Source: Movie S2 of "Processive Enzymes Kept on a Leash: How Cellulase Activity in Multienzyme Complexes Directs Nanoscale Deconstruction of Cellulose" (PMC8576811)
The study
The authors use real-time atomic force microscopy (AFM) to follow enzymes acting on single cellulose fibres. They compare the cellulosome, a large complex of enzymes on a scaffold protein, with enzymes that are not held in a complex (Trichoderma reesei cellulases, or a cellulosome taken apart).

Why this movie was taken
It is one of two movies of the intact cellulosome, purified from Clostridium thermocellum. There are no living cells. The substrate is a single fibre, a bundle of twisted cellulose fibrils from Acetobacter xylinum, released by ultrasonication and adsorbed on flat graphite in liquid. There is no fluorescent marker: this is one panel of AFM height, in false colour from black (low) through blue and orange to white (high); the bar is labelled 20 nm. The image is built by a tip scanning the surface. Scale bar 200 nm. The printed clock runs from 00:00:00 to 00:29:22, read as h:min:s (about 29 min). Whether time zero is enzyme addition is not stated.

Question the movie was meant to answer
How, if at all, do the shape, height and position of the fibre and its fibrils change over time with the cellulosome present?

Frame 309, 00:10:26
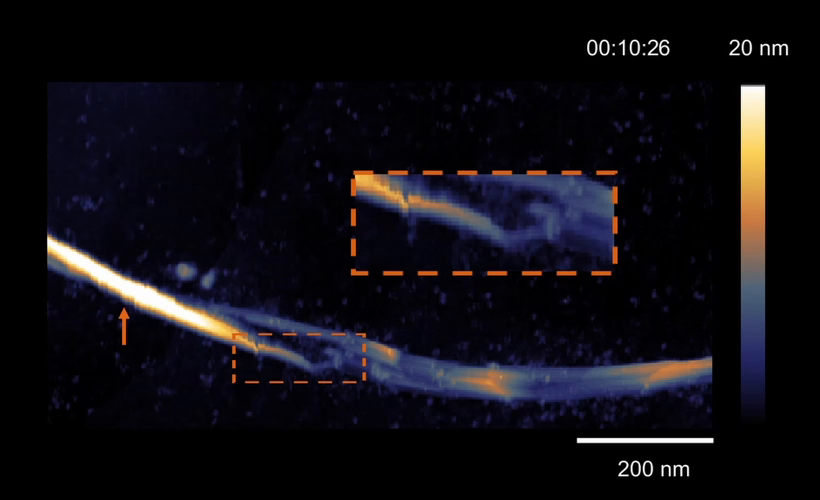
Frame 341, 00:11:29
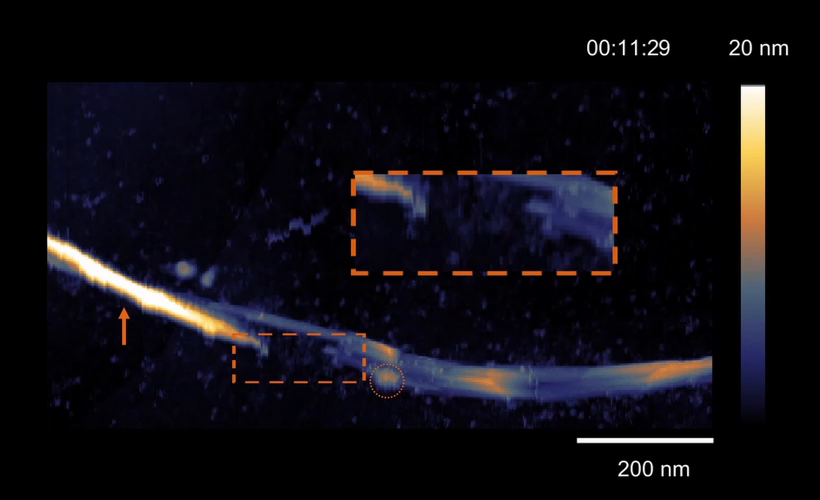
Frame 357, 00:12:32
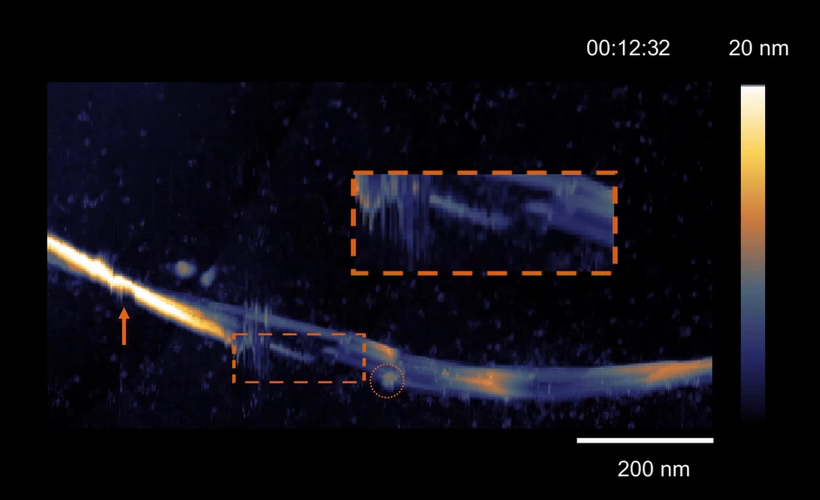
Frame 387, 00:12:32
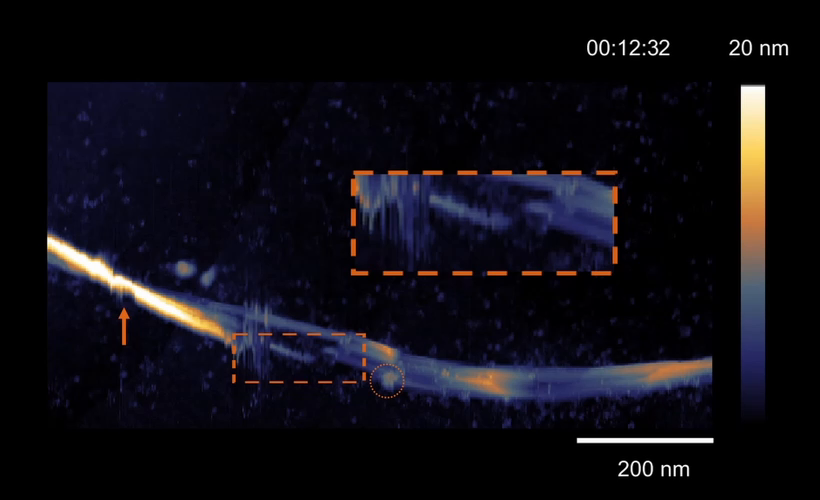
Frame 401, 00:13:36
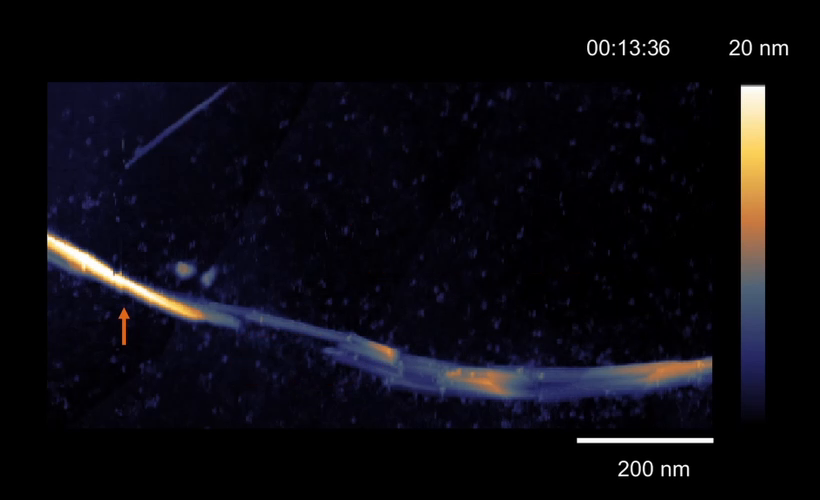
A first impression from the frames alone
The outer layer may have swung out and sprung back once before it peeled for good, hinging at the arrow. Frames: at 11:29 the jagged streak occupies the same slow-scan positions as the missing strand but lies very roughly 180 nm away, too far for a 60 nm piece hinged at the strand's broken end. By eye, the streak's line extrapolates back to the compact stretch near the arrow. Its far end is about as distant from the arrow as the strand's original tip was (both roughly 340 nm). At 12:32 the streak is gone, a slender fibril lies near the strand's old course, and a kink appears at the arrow. At 13:36 a long layer has swung out. Inference: a stiff layer already freed from the arrow to its tip was deflected mid-scan, recoiled, left a hinge scar, and then peeled further. This would put most of the interlayer separation before the visible split and make the 12:32 notch a hinge instead of an enzyme cut. The distances are estimates from reduced images.

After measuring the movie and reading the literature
A loosened cellulose strand swung out and returned
In one scan of one fibre a thin loosened cellulose strand appears about 150-200 nm to the side, a strand is back near its old course in the next scan, and it then peels away for good, while most of the thick layer above it is lost near the spot the authors marked as a cut.

A bundle of cellulose fibrils was loosening under cellulosomes while an AFM tip scanned it. The reader proposed that its outer layer swung out once, sprang back, and then peeled, hinged at the authors' arrow.

First, the limits. This is one event in 1 of 26 scans of one fibre, and 0 of 4 other movies shows it, three of them cropped too tightly to do so. Trace and retrace are not published, so the mid-scan deflection cannot be tested directly. Two tests of the reading came out against it, given below.

The observation holds. At 10:26 a strand crosses the box. At 11:29 its columns are at background beyond x=268, and a jagged streak, 99 nm long and about 5 nm high, starts at that column, 157-205 nm away. At 12:32 a strand lies within 1-8 px of the old course; at 13:36 it is gone and a straight layer lies on the graphite. Streak, returned strand and the 13:36 layer have similar cross-sections, 34, 37 and 27-34 nm2. Out-and-back motion of one thin attached fibril is therefore the best reading, at about 60%. A cut fragment pushed along the scan lines is the main rival, at about 27%. That the tip pushed it is inferred.

The hinge at the arrow fails. The streak's line meets the fibre at x=143-169 in 6 of 6 fits; the arrow is at 124. The distances quoted do not match well either (297 and 321 nm) and cannot locate a hinge. The later layer meets the fibre near x=30, 140-150 nm left of the arrow.

The claim that the notch is not a cut is only half right. At 14:39 the layer runs without a gap through the corresponding place, so not everything was severed. But right of the arrow the fibre lost 209-291 nm2, while the swung layer carries 26-42 nm2, 10-20% of it. The layer's section falls from over 100 to 42 nm2 about 10-50 nm from where the notch should map. Most of the thickness was therefore lost near the mark, in keeping with the authors' cut, although what made the break is not seen.

The nearest paper is the source itself. It says that loosened fibrils are moved by the tip and that the tip displaced this part at 12 min after a cut. Its figures omit 11:29 and 12:32. What remains new is small: one excursion with return, and a thin strand that survived an apparently partial cut. It is a detail of a known tip effect, not a new cellulosome mechanism.

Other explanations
1. Detached fragment pushed along the fast axis (about 27%). For: same columns and similar length as the missing strand; the push would keep the columns. Against: a strand is back near the old course one scan later, and no loose piece is left on the graphite; a different fibril at 12:32 is not excluded.
2. Partial cut near the arrow, by enzyme or by tearing, leaving a thin fibril intact (about 60%; compatible with the best reading). For: section drop in the swung layer near the mapped notch and the missing 80-90%. Against: the drop lies some 10-50 nm nearer the base than the notch; the cause is not seen.
3. Whole layer buckled at the arrow, no cut (about 10%). Contradicted by the section budget and by the line fits.
4. Complete severing at the arrow before 12:32 (about 10%). Contradicted by the continuous layer at 14:39.
5. Imaging artefact only (under 5%): neighbouring fibril and blobs image normally in the same columns.
6. Swing without the tip (about 10%): not excluded by any test; the jagged line and 12:32 flutter favour the tip.

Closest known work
PMC8576811 (opened; source and nearest): already reports fibrils loosened by cellulosomes and moved by the tip, and this part displaced at 12 min after a cut. Left as new: one out-and-back excursion before the final peel, and a thin strand continuous past the mark. PMC13010264 (passages opened): AFM of cellulose degraded by cellulases and cellulosome, with peeling and detached fragments; no recoil in those passages. PMC10877591 (passages opened): cellulosome motion on fibrils; no tip-driven swing in those passages. PMC4828794 and PMC4491835 (abstracts only): exoglucanase peeling; kinks in single nanocellulose fibrils. The 2020 ACS Central Science cellulosome paper cited by the source was not found by search and not read.

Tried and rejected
Whole layer intact across the arrow, held in my first draft: dropped after the section budget. Hinge at the arrow: dropped after the subset fits. Chance figure of about 7% for the line meeting x=112-153: not used, because the window was chosen after seeing the result. Equal-radius hinge: too sensitive. Layer length against arrow-to-tip length (329 nm visible against 297-339 nm, depending on the tip): does not decide. Scan direction from residual drift: alternation is suggested late in the movie, not settled at 11:29; if it ran left to right, the compact stretch was recorded before the jump and cannot be its scar. First drift script failed. Fibre widths near the two blobs were not used.

